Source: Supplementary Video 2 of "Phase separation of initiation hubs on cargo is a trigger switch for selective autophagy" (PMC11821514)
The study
The authors use budding yeast, purified proteins and human cells to ask how autophagy proteins are organised on cargo in selective autophagy, and how receptor–cargo binding strength affects this. Atg11 is a scaffold protein that binds cargo-bound receptors.

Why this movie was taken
It is one of twelve example time-lapses (Videos 1–12) following GFP–Atg11 on the Ape1 cargo complex in live yeast. Cells carry GFP–Atg11, BFP–Ape1 from its endogenous promoter, and extra untagged Ape1 from a copper-inducible promoter (50 µM CuSO4), and are in mid-log growth. One related figure also lists Vac8-mCherry. Green is taken to be GFP–Atg11; no other colour is visible in the two frames supplied. The view is a single 20 × 20 pixel crop without labels, clock or scale bar. The methods give 20 s intervals and at least ten frames for kymograph time-lapses; whether this applies exactly to this file is unsure. The file has 133 frames but only about 38 distinct ones, so many repeat. The cargo outline is not marked.

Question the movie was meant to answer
How does the GFP–Atg11 signal at the Ape1 cargo behave over time?

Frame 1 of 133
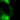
The system is selective autophagy of Ape1, a vacuolar aminopeptidase, in growing yeast. From other work, Ape1 precursor assembles into a condensate in the cytosol, and the receptor Atg19 forms a layer on its surface, bound with low affinity (PMC12674472). Atg11 binds the receptor, tethers Atg9 vesicles (PMC6687201) and links the cargo to Atg1 kinase, so helping to start a phagophore; Vac8 on the vacuole membrane binds Atg11 directly and holds the machinery there (PMC8664900). Extra Ape1 from the copper promoter probably enlarges the condensate until its surface can be resolved. The experiment can then ask whether Atg11 stays spread over that surface, moves along it or gathers at one site.

At the start, GFP–Atg11 is already concentrated unevenly: two strong patches lie apart, the larger one lobed, with a much weaker band running between them and little signal in the middle. Supplementary Video 1 shows the same cargo, image for image, in a wider field. There, these patches are parts of one closed ring of Atg11 patches around a dark interior, as expected for the rim of a large Ape1 condensate. The view here holds only the part of the ring turned away from the main vacuole, which a second marker, probably Vac8, outlines; the brightest stretch of rim faces that vacuole and lies outside the crop. The cargo itself is not labelled visibly, one image cannot show whether the patches move, and nothing here shows a phagophore.

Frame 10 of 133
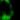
Atg11 keeps its patches over this interval, which holds only two new images, 20 s apart if the stated interval applies. The larger assembly loses its single brightest point on the arc side and becomes more even, while the smaller one dims within the view. The smaller one has not simply lost Atg11: it is cut by the crop edge, and in the wider field its Atg11 spreads along the rim toward the vacuole side, so this stretch keeps about the same share of the ring's signal. Atg11 is probably rearranging within the patches, though some bleaching and noise are expected at this signal level.

The weaker Atg11 on the arc between them changes more. Its brightest part lies about midway along the band at first, then closer to the larger patch, where the two now nearly join. Atg11–receptor complexes may be sliding along the cargo surface toward the larger assembly, but local binding and release would look alike, and three time points do not establish a direction.

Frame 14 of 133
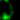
Atg11 is again concentrated within its larger assembly: the even patch regains one strong focus, while its side nearest the weak band dims. Bleaching alone cannot explain this, since the peak rises above its earlier value. The ring as a whole keeps its signal over this single step, while the larger assembly's share of it grows slightly, so Atg11 is more likely shifting along or within the rim than arriving in bulk from the cytosol, although focus changes and noise remain possible. The smaller assembly also becomes more compact, drawing in from the arc.

Between them, Atg11 is now thinner and more evenly spread along the arc, with less of it beside the larger patch and somewhat more midway. That material may have joined the patch, spread back along the rim or detached, and these cannot be told apart. Steady sliding toward the larger patch is therefore not supported. This is only one new time point, so the refocusing could be a brief fluctuation.

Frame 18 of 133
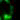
Atg11 keeps a strong focus in its larger assembly, so the concentration seen in the last note was not lost at once. That assembly loses its extension on the side away from the arc and fills out on the side nearer it. The cargo itself barely moves in this step, by about 2% of its diameter and perhaps a two-degree turn, judged from the whole ring in the wider field. That is less than the displacement of the patch, so Atg11 has probably rearranged within it.

The weak Atg11 on the arc is again strongest midway between the assemblies, as at the start, and fainter beside the larger one. This favours fluctuation, by local binding and release or back-and-forth diffusion, over steady delivery into the large patch. A third Atg11 patch now enters the view at the crop edge, beyond the larger assembly on the side away from the arc. It belongs to this cargo: the wider field shows it as the next patch along the same ring, already present before.

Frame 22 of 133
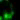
Atg11 gathers toward the larger assembly in this single step. The arc loses signal midway and gains a spot directly beside that assembly, while the assembly broadens toward the arc and gains about 10% in total signal, although its peak is slightly lower. The whole ring dims by about 10% at the same time, so this is a real rise in the larger assembly's share. Atg11–receptor complexes sliding along the rim into it would look like this, but binding there and release elsewhere would too.

The smaller assembly almost disappears from the view, but mostly because of what the crop shows. The cargo has moved slightly, by about 4% of its diameter away from the vacuole and toward the crop edge. In the wider field the arc-side focus of that assembly does fade strongly, while its neighbour nearer the vacuole, outside the view, brightens a little, so that stretch of rim loses only a small part of its share. Atg11 there has probably shifted along the rim toward the vacuole side rather than left the cargo, and there is no single dominant site.

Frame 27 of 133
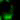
Atg11 spreads more evenly within its larger assembly and loses the gain of the last note: the single dominant focus weakens, the other lobe brightens until the two are nearly equal, and the spot beside the assembly on the arc fades. Bleaching would not change the lobes' relative strength, so Atg11 is probably redistributing within the patch and along the rim or exchanging with the cytosol, though focus changes and noise remain possible. The change appears in one step, so its speed is unresolved.

The larger assembly also retreats from the smaller site. The ring's centre stays put in this step, so the retreat is not cargo movement; it comes from Atg11 leaving the assembly's inward and arc-side edge. The smaller site recovers slightly at the crop edge, and in the wider field that stretch of rim regains some of its share of the ring's signal.

On the arc, Atg11 stays faintly visible midway, again favouring fluctuation over steady delivery.

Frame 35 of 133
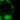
Atg11 now marks a more continuous rim. The smaller site's signal extends inward from the crop edge and along the arc, almost meeting the midway spot, and fainter Atg11 continues from there toward the larger assembly. The midway spot brightens and then fades slightly, again without steady travel toward the larger assembly.

Within that assembly, Atg11 briefly gathers into one strong focus and reaches toward the smaller site, then becomes dimmer and spreads across its width. Such reversible focusing probably reflects local rearrangement or exchange with the cytosol, with focus changes also possible. Its final retreat coincides with a return of the whole cargo by about 2–3% of its diameter, which also brings more of the smaller site into view. In the wider field that site's strongest focus still lies just beyond the crop edge, on the side nearer the vacuole, so its weakness in this view understates it. Atg11 remains divided among several patches of one rim.

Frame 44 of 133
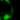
Atg11 moves back into the arc-side part of the smaller assembly, which brightens in the view and stays visible. In the wider field this stretch of rim keeps the same share of the ring's signal throughout; its focus nearer the vacuole fades as the arc-side focus brightens. The recovery is therefore mainly Atg11 shifting along the rim within one assembly, not net binding from the cytosol, and its earlier fading here was not a loss from the cargo.

Within the larger assembly, Atg11 first spreads broadly and evenly, then gathers into a strong focus on the side away from the arc while the nearer side dims. The third patch, next along the rim on that side, fades in the same step, so some Atg11 may have passed from it into the larger assembly.

Along the arc, the midway Atg11 stretches toward the larger assembly, then fades, leaving a faint connection there and a wider gap near the smaller site. Some could have slid along the rim into the larger assembly, but detachment would look similar.

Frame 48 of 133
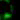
Much of the change in Atg11 position here probably comes from the whole cargo moving, or from drift. The larger assembly shifts toward the smaller site, the smaller one pulls back toward the crop edge and loses much of its inward tail, and the brightest Atg11 on the arc shifts the same way. Rotation of a round cargo would not carry opposite sides in the same direction.

Atg11 also redistributes in ways that a simple shift cannot explain. The compact focus in the larger assembly weakens and broadens toward the arc side, reversing the concentration seen in the last note. This again suggests local rearrangement or exchange with the cytosol, though a focus change is possible.

Midway along the arc, Atg11 strengthens while its link to the larger assembly fades, so the earlier stretching toward that assembly was not the start of steady delivery. Fresh binding or diffusion back along the rim could restore this midway pool. Atg11 remains unevenly spread, with two sites still present.

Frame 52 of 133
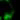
Atg11 on the arc shifts a long way in a single step, from midway to just beside the larger assembly, where it forms a spot. The cargo moves back by only about 4% of its diameter, reversing the shift of the last note, whereas the brightest arc signal moves by about a third of a diameter along the rim. Cargo movement therefore cannot explain it: Atg11–receptor complexes slid along the surface, or Atg11 left one place and bound at another. Earlier spots beside the larger assembly were transient, so lasting delivery is not shown.

Atg11 also returns to a more compact focus within the larger assembly, on the side away from the arc. That assembly retreats from the smaller site more than the cargo does, so part of its change is again internal.

The smaller assembly dims in the view, but in the wider field its stretch of rim keeps its share of the ring's signal and brightens slightly on the vacuole side, just beyond the crop. Its Atg11 has moved along the rim, not left the cargo. The arc is fainter midway but still traces a thin curve around the dim centre.

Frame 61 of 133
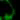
Atg11 spreads out along the rim and is less concentrated in its larger assembly. First the single focus there gives way to two, with the arc-side lobe gaining most, while the spot beside it on the arc brightens and becomes compact. Then the assembly dims, spreads across its width and retreats from the smaller site, as the spot stretches into a band along the arc. With the smaller site's tail also lengthening, faint Atg11 now links both sites around a dim centre, the most complete rim so far and further support for one Ape1 condensate.

The retreat and the smaller site's slight recovery fit cargo movement or drift, but the spot's extension the opposite way does not. Atg11–receptor complexes may be diffusing out of the larger assembly along the cargo surface, though fresh binding or a focus change could look the same. The spot beside the larger assembly lasted longer than earlier ones, yet did not end in gathering there; Atg11 remains uneven but not confined to one site.

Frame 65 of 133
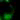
Atg11 becomes more patchy again: the nearly continuous rim of the last note breaks up, leaving two separate sites. The band beside the larger assembly fades most, the midway signal also dims, and the smaller site loses its inward tail even as its part at the crop edge brightens. Bleaching would not dim the rim while brightening a site. Atg11 may have moved along the cargo surface into the two sites, or detached from the rim while cytosolic Atg11 bound elsewhere; a focus change could also contribute.

Within the larger assembly, Atg11 draws in from the arc side and concentrates toward the opposite side. The assembly also reaches toward the smaller site, whose retreating tail fits a shared cargo shift or drift, but a simple shift would not empty the arc. The spreading in the last note was therefore a transient fluctuation, not the start of lasting dispersal, and Atg11 has still not gathered at one site.

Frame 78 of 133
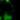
Atg11 shifts toward the arc within its larger assembly, then evens out again. The focus first moves from the side away from the arc to the arc-facing side, and the assembly next reaches toward a faint spot that strengthens on the rim. Meanwhile the smaller site's peak dims as its tail lengthens along the arc, and in the wider field its focus nearer the vacuole brightens. Atg11–receptor complexes may be diffusing along the cargo surface in both directions, though local binding or a focus change could look alike.

This spreading does not last. In the final step the larger assembly flattens and retreats slightly, the spot beside it disappears, and the smaller site brightens strongly. As that brightening comes, its vacuole-side neighbour dims, and the whole stretch of rim keeps a steady share of the ring's signal, so Atg11 has mainly moved within that assembly. A faint extension now projects from the larger assembly inward, over the dim centre and not along the rim; it may be Atg11 on the cargo surface just above or below the focal plane, but appears only once. The share of the ring's Atg11 in the larger assembly has not changed.

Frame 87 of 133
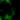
Atg11 is lost from the larger assembly and appears elsewhere on the rim. That assembly first flattens into a broad band, then dims markedly and keeps only a narrow focus toward the side away from the arc; its share of the ring's signal falls from about a fifth to about a seventh. Beside it, an Atg11 spot appears on the arc, then brightens and stretches until the two nearly join, although a gap remains nearer the smaller site. The smaller site's peak softens in the first step, but its tail lengthens inward and its total signal holds, so it is spreading, not losing Atg11. The third patch, beyond the larger assembly on the side away from the arc, also brightens.

Bleaching would not brighten the arc while the larger assembly dims, and a focus shift of the whole cargo should have weakened its other patches too, which it did not. Atg11–receptor complexes are probably diffusing out of the larger assembly along the cargo surface, with release there and binding elsewhere as the alternative.

The inward extension noted last time disappears at once, so it was transient. Arc spreading like this has reversed before, so lasting dispersal is not shown.

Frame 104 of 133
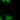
Atg11 withdraws from the arc, so the spreading in the last note was again temporary. The spot beside the larger assembly first shrinks and lies nearer midway, then disappears, while the other site's tail reaches farther along the arc and then shortens. The spot and tail move toward each other, which a shared shift of the cargo cannot explain. Atg11–receptor complexes could be diffusing along the cargo surface into that site, but detachment plus fresh binding could look the same.

The balance between the sites has changed. The larger assembly narrows, leans toward the arc and ends compact without regaining the Atg11 it lost, while the site I called smaller now holds more of the ring's signal, about a fifth against about a seventh, so that label no longer fits. Its second focus, on the vacuole side, only seems to appear here: the wider field shows it was already present just outside the crop, and the cargo's shift by a few per cent of its diameter brings it into view.

A faint Atg11 spot also shows for a time over the cargo's dim centre. Being off the rim, it probably lies on the surface above or below the focal plane.

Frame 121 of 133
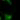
Atg11 leaves the site that had outweighed the larger assembly. Its arc-side focus first draws out into a tail along the arc. Then, in one step, both its foci dim, the tail's far end becomes relatively prominent, and an isolated Atg11 spot appears on the arc near the larger assembly. The cargo hardly moves in that step, so this is not the crop hiding the site: its share of the ring's signal falls from about a fifth to an eighth, while the arc and the vacuole-facing side of the rim both gain. Atg11–receptor complexes are probably diffusing along the cargo surface in both directions, with release and rebinding or a focus change also possible.

The arc spot is gone in the next image, so delivery from it into the larger assembly is not shown. That assembly changes little by comparison; its compact focus moves slightly away from the arc and back to the arc-facing side. It is the stronger of the two sites in this view again, but the strongest Atg11 on this cargo is on the vacuole-facing rim outside it, and earlier reversals caution against calling any of this lasting gathering.

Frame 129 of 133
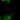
Atg11 withdraws from the arc again and the smaller site recovers, undoing the spread in the last note. Its tail first shortens, leaving a faint detached spot that then fades, and its vacuole-side focus brightens strongly at the crop edge. In the wider field the neighbouring stretch of rim toward the vacuole dims meanwhile, so Atg11 has probably moved along the surface into this focus from both sides, though detachment plus fresh binding would look similar.

The larger assembly first gathers into a compact, bright focus, then dims and broadens away from the arc, keeping only a narrow focus on the arc-facing side. The ring does not shift in the direction of this apparent retreat, so it reflects Atg11 rearranging within the assembly. A faint Atg11 spot appears on the arc beside it, only once, so outward spreading is not shown.

Over the movie, Atg11 fluctuates between patches and rim without gathering at one site. Beneath the fluctuations there is a slow net change: the side away from the vacuole ends with a nearly empty arc and a weaker larger assembly, while the vacuole-facing rim outside this view keeps its Atg11 best.

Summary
In selective autophagy of Ape1, the receptor Atg19 coats the cargo condensate with low affinity (PMC12674472), and Atg11 binds it and helps recruit the machinery that builds a phagophore (known from other work). The file holds 31 real images, each repeated about four times; at 20 s this is 10 minutes. Supplementary Video 1 shows the same cargo in a wider field: the two assemblies and the weak arc seen here are parts of one closed ring of Atg11 patches, and the crop holds mainly the side away from the vacuole. The cargo keeps its size and moves by only a few per cent of its diameter between most images. Atg11 gathers beside and in the larger assembly at frame 22, spreads into the most continuous rim at 61, becomes patchy by 65, leaves the larger assembly by 87 and the arc by 104. The smaller assembly then outweighs the larger, disperses by 117–121 and recovers by 129. Its apparent near-loss at frame 22 was largely Atg11 shifting along the rim past the crop edge. Signal on the whole ring falls by about half. A separate Atg11 spot in the same cell falls by a little over a third, so much of this is probably bleaching.

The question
Atg11 stays in patches that persist for minutes but exchange weight, stretch and shift along the cargo rim between images, and no gathering into one site is visible. Frames 22, 48, 52, 61, 87 and 117 show the arc filling or rearranging; frames 87 and 129 show Atg11 leaving one patch as others hold or gain. These changes fit mobile Atg11–receptor complexes on the cargo surface. Cargo movement is too small to explain most of them, but release and rebinding from the cytosol, and surface outside the focal plane, are not excluded. There is also a slow net change: the larger assembly falls from about a fifth to about a seventh of the ring's signal and the arc nearly empties, while the vacuole-facing rim rises from about a fifth to over a quarter. The arc's loss is partly exaggerated, because the display cuts off faint signal. With no visible cargo label and no comparison of receptor binding strength, this movie cannot establish the mechanism or its dependence on that strength.

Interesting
1. Atg11 is retained best where the cargo faces the vacuole, outside this crop, and declines on the far side. Vac8 binds Atg11 directly with low affinity (PMC8664900), so contact with the vacuole may hold Atg11 there. In their commentary, the authors describe Atg11 clusters rearranging toward the vacuole and merging when autophagy is induced (PMC12674472); these growing cells may show a weak form of that. Confidence is moderate for the trend in this one cell, low for the cause. The same measurement in many cells, with and without Vac8, would test it.

2. The patches away from the vacuole still recur at similar places, so vacuole contact cannot be needed for every patch. Clustering of Atg11 itself or Atg9 vesicles could suffice. Confidence is moderate for the recurrence, low for the cause. Imaging Atg9 with Atg11 would help.

3. Signal often passes between neighbouring foci of the same patch while the patch total stays steady (the smaller assembly at frames 35–44 and 65–78). This favours movement along the surface over exchange with the cytosol. Confidence is moderate. Photoactivating one focus, with the cargo tracked in 3D, would separate these.

